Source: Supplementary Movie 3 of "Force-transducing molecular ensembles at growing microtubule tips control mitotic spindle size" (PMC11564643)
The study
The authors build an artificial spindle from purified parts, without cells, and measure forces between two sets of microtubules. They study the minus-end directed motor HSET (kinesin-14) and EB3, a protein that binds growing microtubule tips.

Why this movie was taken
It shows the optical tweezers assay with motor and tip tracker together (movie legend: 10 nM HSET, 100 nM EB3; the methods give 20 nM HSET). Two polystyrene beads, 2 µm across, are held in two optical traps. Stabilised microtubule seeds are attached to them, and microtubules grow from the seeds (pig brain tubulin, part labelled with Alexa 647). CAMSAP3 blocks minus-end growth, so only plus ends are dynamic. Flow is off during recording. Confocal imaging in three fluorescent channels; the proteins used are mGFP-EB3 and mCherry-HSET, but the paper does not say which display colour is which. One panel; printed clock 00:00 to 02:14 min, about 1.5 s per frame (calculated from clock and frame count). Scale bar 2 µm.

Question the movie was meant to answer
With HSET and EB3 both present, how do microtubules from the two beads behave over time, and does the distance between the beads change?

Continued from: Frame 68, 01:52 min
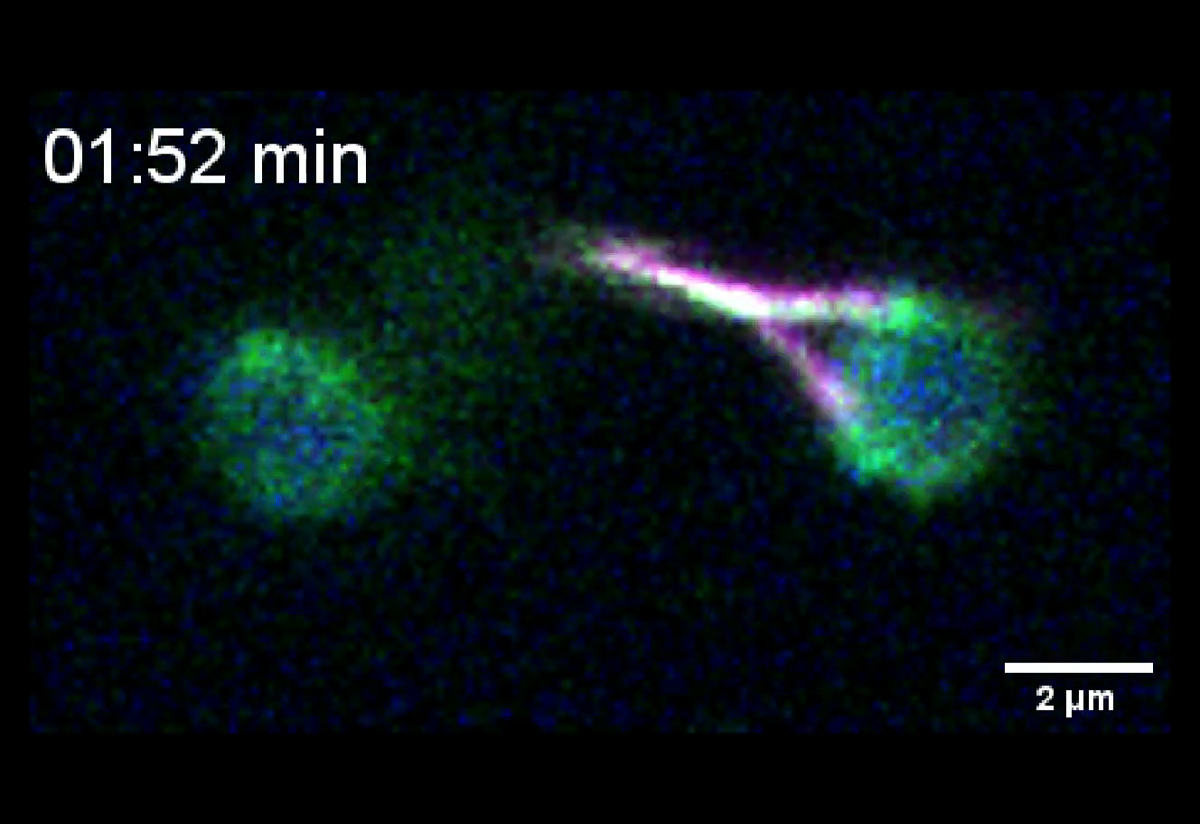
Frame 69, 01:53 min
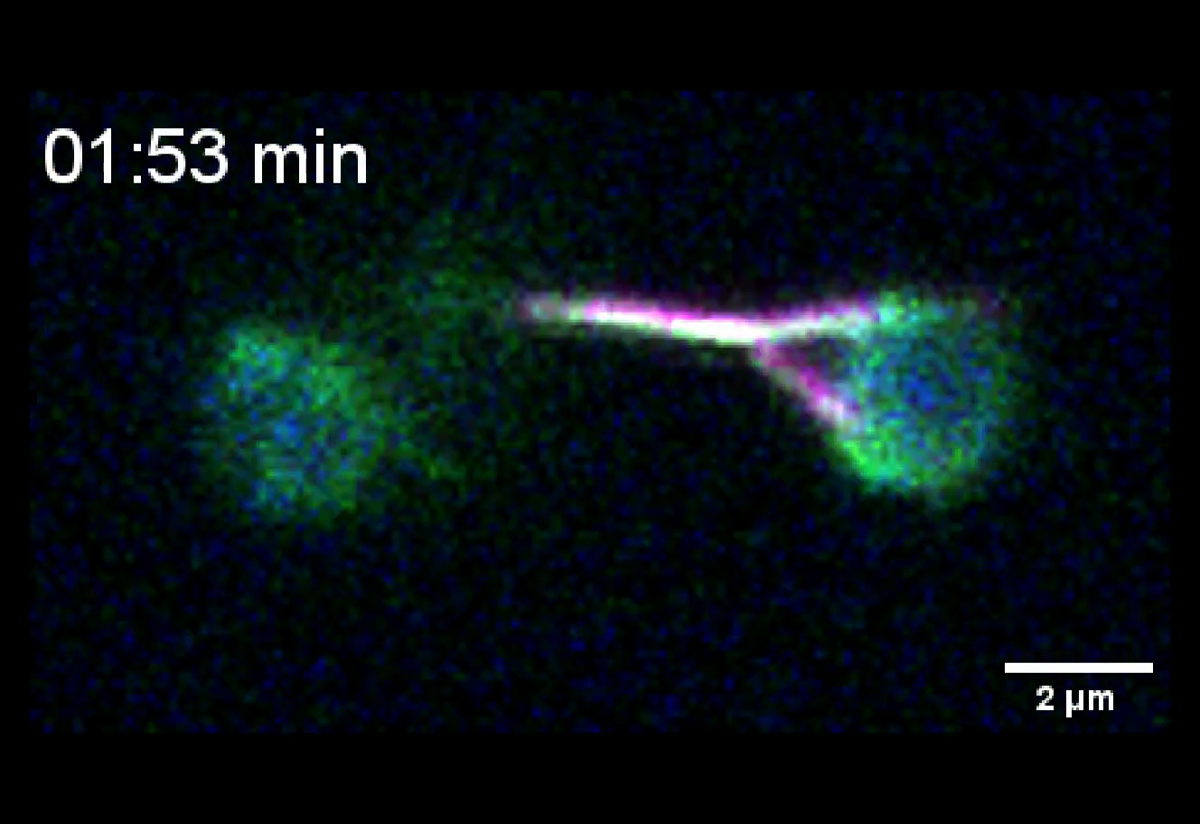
The crosslinked bundle swings back toward the bead-to-bead line within about 1.5 s, so its earlier tilt looks like a reversible swing rather than steady release. The overlap turns by roughly 10°, the fork drops about 0.35 µm and the far tip drops nearly 0.8 µm. That is far too fast for HSET stepping, and thermal pivoting is the likelier cause. The two roots keep nearly the same positions on the right bead, so they probably bend or hinge while HSET crosslinks hold the fork closed.

The strongly shared signal, sharp again almost to its end, regains about 3 µm. This supports tip blur, not slippage, as the reason it looked shorter a moment ago. The bundle still ends well short of the left bead, with only diffuse haze in the gap. A lost left anchor therefore remains the best reading, although a slack, out-of-focus link is possible. Bead separation is unchanged, so the swing gives no sign of a renewed pull.

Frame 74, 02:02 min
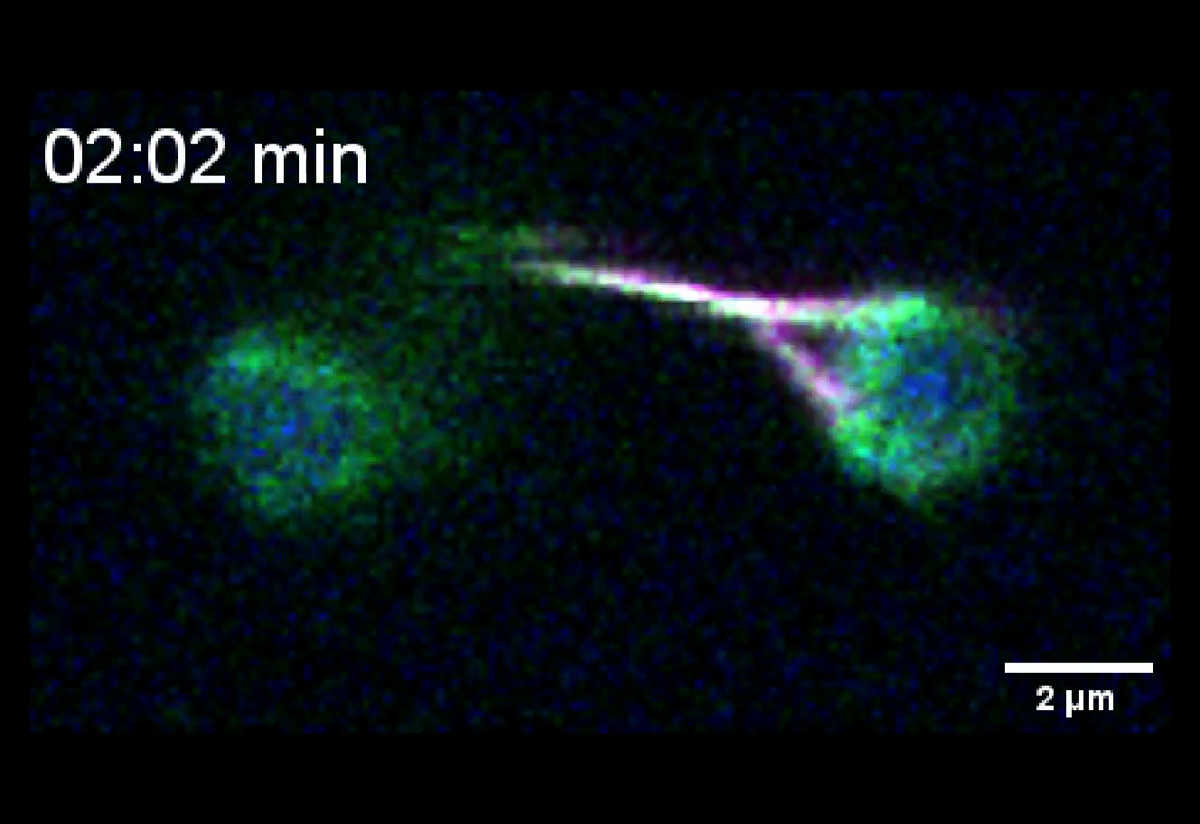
The crosslinked bundle keeps pivoting on the right bead's roots without shortening the spindle, so HSET still seems to hold filaments together without pulling against the left bead. The tilt rises to roughly 17° by 01:55, falls back within 1.5 s, then recovers more gently to about 10°. These reversals fit thermal swinging better than directed stepping. The fork ends about 0.3 µm higher, bringing the upper root nearly into line with the bundle, so bending at the roots probably takes up the motion.

At 01:58 a thin, faint strand comes briefly into focus, continuing about 1 µm past the bundle's bright end yet stopping over 1 µm short of the left bead. This supports a detached left microtubule still gripped in the overlap. The short, offset segment at the tip now could be that same strand caught mid-swing during the scan, though a slack, out-of-focus link remains possible. The overlap stays near 3–3.3 µm, with no clear sliding, and bead separation is unchanged.

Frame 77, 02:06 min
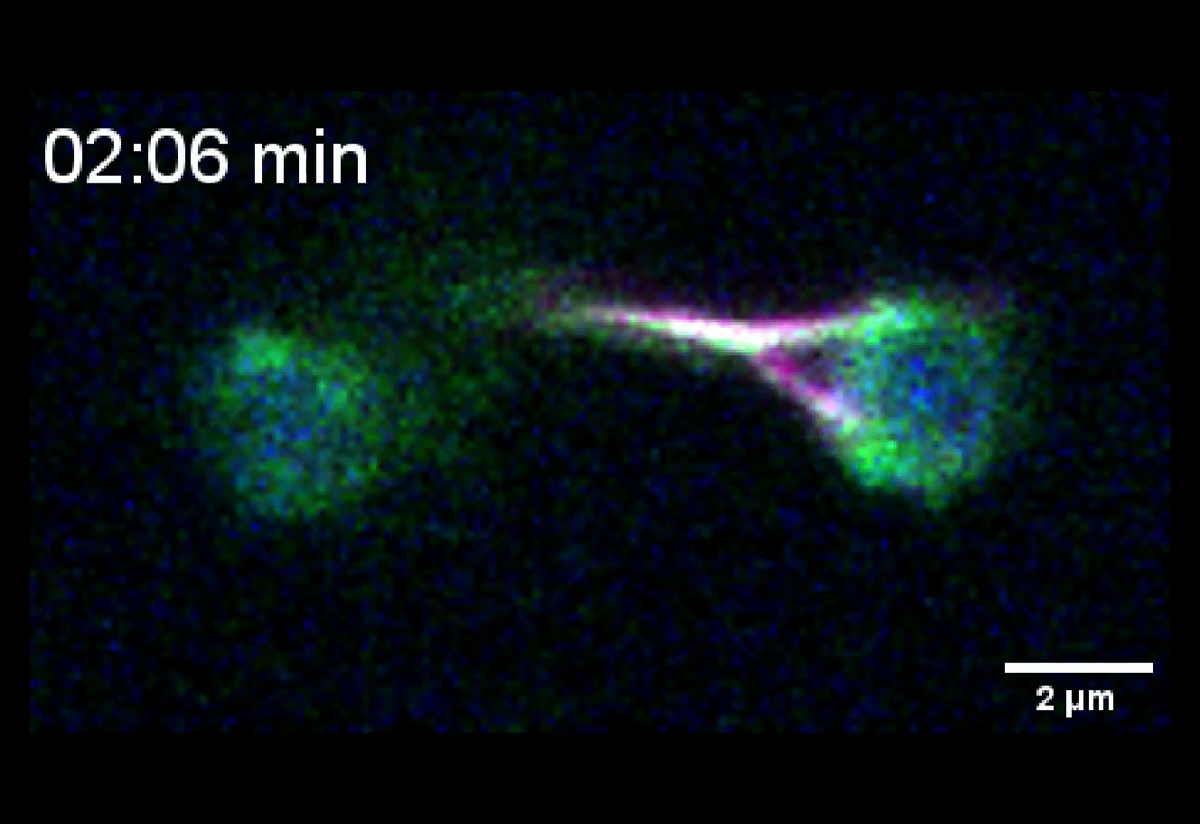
The crosslinked bundle makes its widest swing yet and then falls back, which strengthens the reading that its left end is free. Its tilt jumps from about 10° to 25° by 02:03, then drops through roughly 17° to 8° by 02:06. HSET stepping could not move the far end by a micrometre in 1.5 s, and its direction should not reverse, so thermal pivoting remains the likely cause. At the peak, the bundle's tip is about 3 µm from the left bead's surface. A left microtubule near its earlier 5 µm length, with over 3 µm held in the overlap, could not span that gap unless it had slipped out substantially.

The fork drops about 0.3 µm while both roots keep nearly the same places on the right bead, so root bending or hinging probably absorbs the swing. The bright overlap now looks shorter, about 2.5–3 µm, but its hazy tip fits blur rather than loss of crosslinks. Bead separation is unchanged, with no sign of recapture or pull.

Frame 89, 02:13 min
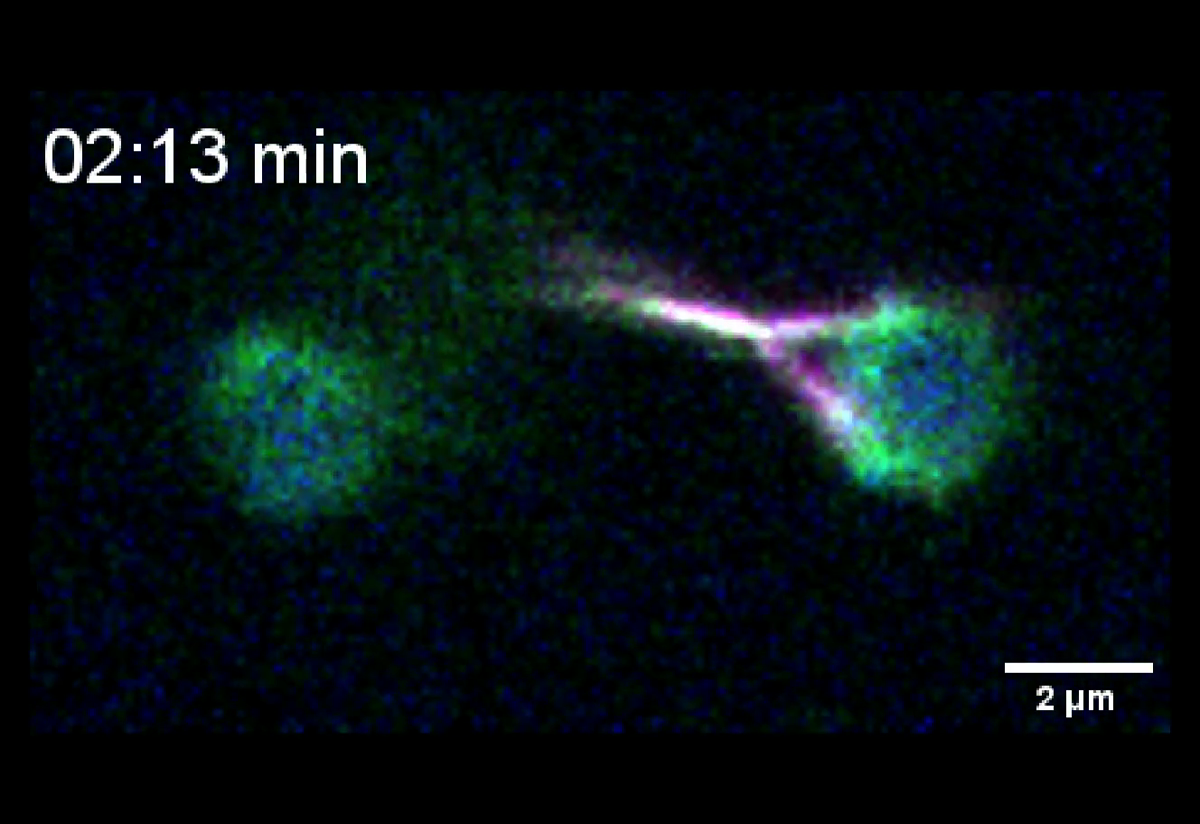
The HSET-crosslinked bundle ends the movie as a freely swinging lever on the right bead, still holding together but making no visible connection to its partner. Its tilt stays near 9° at 02:07, jumps to about 23° by 02:08, returns to roughly 10° by 02:10, and then rises to about 25° before settling near 15°. Such fast reversals again fit thermal bending around the roots, which hold nearly the same places on the right bead.

The sharp shared signal reaches about 3 µm at 02:07 and only about 2 µm now. Haze still extends to roughly 3 µm, so tip blur or loss of focus remains likelier than sliding or shortening.

Bead separation is unchanged to the end. In this recording, opposing microtubules were captured and zipped together, with a spell of probable inward sliding, but the link was probably lost at the left anchor without measurably shortening the spindle. EB3's separate contribution cannot be judged without a comparison lacking it.

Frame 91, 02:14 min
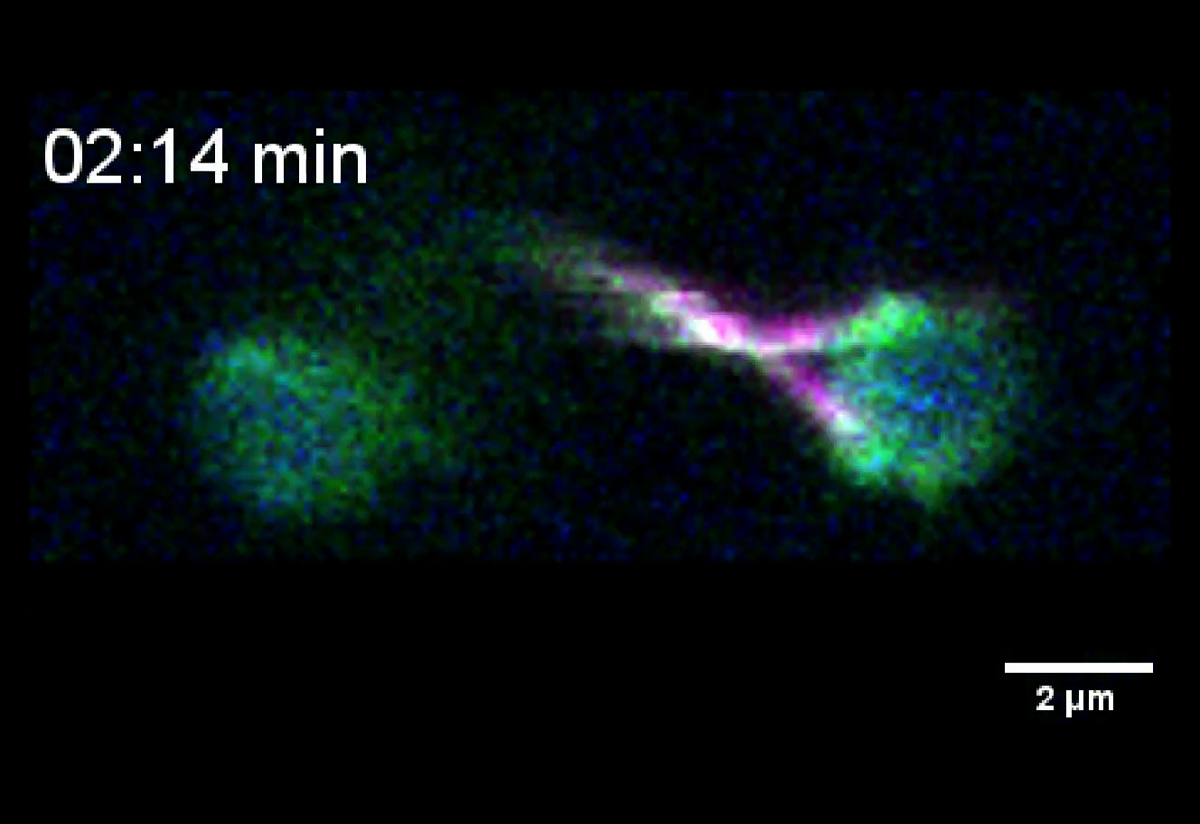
The HSET-crosslinked bundle is still swinging on the right bead's roots when the recording stops, with no sign of recapture or pulling. In about 1 s its tilt rises from roughly 15° to 25–30°, at least as wide as any earlier swing, while the fork drops about 0.25 µm and the hazy far end rises by about 0.5 µm. This opposite motion fits a lever hinging near the fork, with the upper root bending and both roots keeping nearly the same places on the bead. Thermal motion again explains the speed better than HSET stepping.

The overlap now looks broken into steps and fans out toward its tip, probably because it moved during the line scan. Some splaying of its filaments as crosslinks let go cannot be excluded from this last frame, though the fork stays closed. Only diffuse haze, probably the left bead's own out-of-focus filaments, lies between the bundle and that bead, and bead separation is unchanged within about 0.1 µm. The left bead still holds the orientation it took when the bridge broke, so some hidden restraint on it cannot be excluded.

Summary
Two beads stand in for spindle poles, carrying microtubules whose plus ends alone are dynamic. HSET can crosslink these filaments and step toward minus ends, while EB3 binds growing tips. At 00:00 the arrays are separate, and two roots on the right bead are already joined into one bundle. Fast swings, partly bead rotation, bring the arrays into contact by 00:05. They then form a flexible hinge whose contact shifts back and forth (00:32). From about 00:45 to 01:00 the bridge sinks steadily and the contact creeps inward at roughly 40–50 nm/s, which could be HSET sliding, while the left array is bowed. By 01:05 the arrays zip into one straight, probably antiparallel bundle, too quickly for motor stepping alone, as both beads turn their roots toward the axis. From 01:05 to 01:42 the left array's signal withdraws from its bead, leaving a faint strand, and the overlap contracts slightly. By 01:47 the left connection is probably lost; both beads turn back, and the bundle pivots on the right roots until 02:14.

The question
The movie answers the question partly. Microtubules from the two beads meet, stay coupled, align and later probably separate from the left bead (00:05, 00:32, 01:05, 01:47, 01:52). The distance between the beads does not change by more than about 0.1 µm: their centres stay about 8.5 µm apart throughout. This does not rule out force, because weak forces in a stiff trap move a bead less than the image resolves; aligned kinesin-14 links give only sub-piconewton forces in other work (PMC5992172). The movie's legend assigns a pushing force to this recording, but these frames cannot show its direction: the bow before 01:00 could fit compression, while the turning of the beads toward the axis fits tension or a stiffening bundle. The trap force trace is needed. Only two of the three signals are clearly detectable on the filaments, so one recording cannot separate EB3's role from HSET's.

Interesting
First, alignment is faster than motor stepping: about 1 µm closes in 1.5 s near 01:02, while the right bead turns about 13°. Crosslinks may capture thermal bends and rotation and zip filaments together. Even the slower 40–50 nm/s creep exceeds the roughly 8 nm/s measured for HSET alone in one assay (PMC13265731). I am fairly confident of the speeds, less of the mechanism. Faster imaging with motor-dead HSET that still crosslinks would test it.

Second, the link to the left bead weakens well before it breaks: one filament signal withdraws about 1 µm from that bead between 01:05 and 01:42. At 01:47 the left bead turns back about 70° and the right about 10° in one frame, so the bridge had been holding both beads rotated. I am confident of these motions, only moderately of an anchor failure: the left microtubule could have slid, slipped or shortened, and a hidden link may remain. Differently labelled microtubules on each bead, with force traces, would distinguish these.

Third, a bright patch stays about 3–3.5 µm along the left array until at least 00:45, suggesting a lattice-bound cluster rather than a growing tip. Confidence is moderate. Kymographs and EB3-free controls would show whether HSET, EB3 or both persist there.

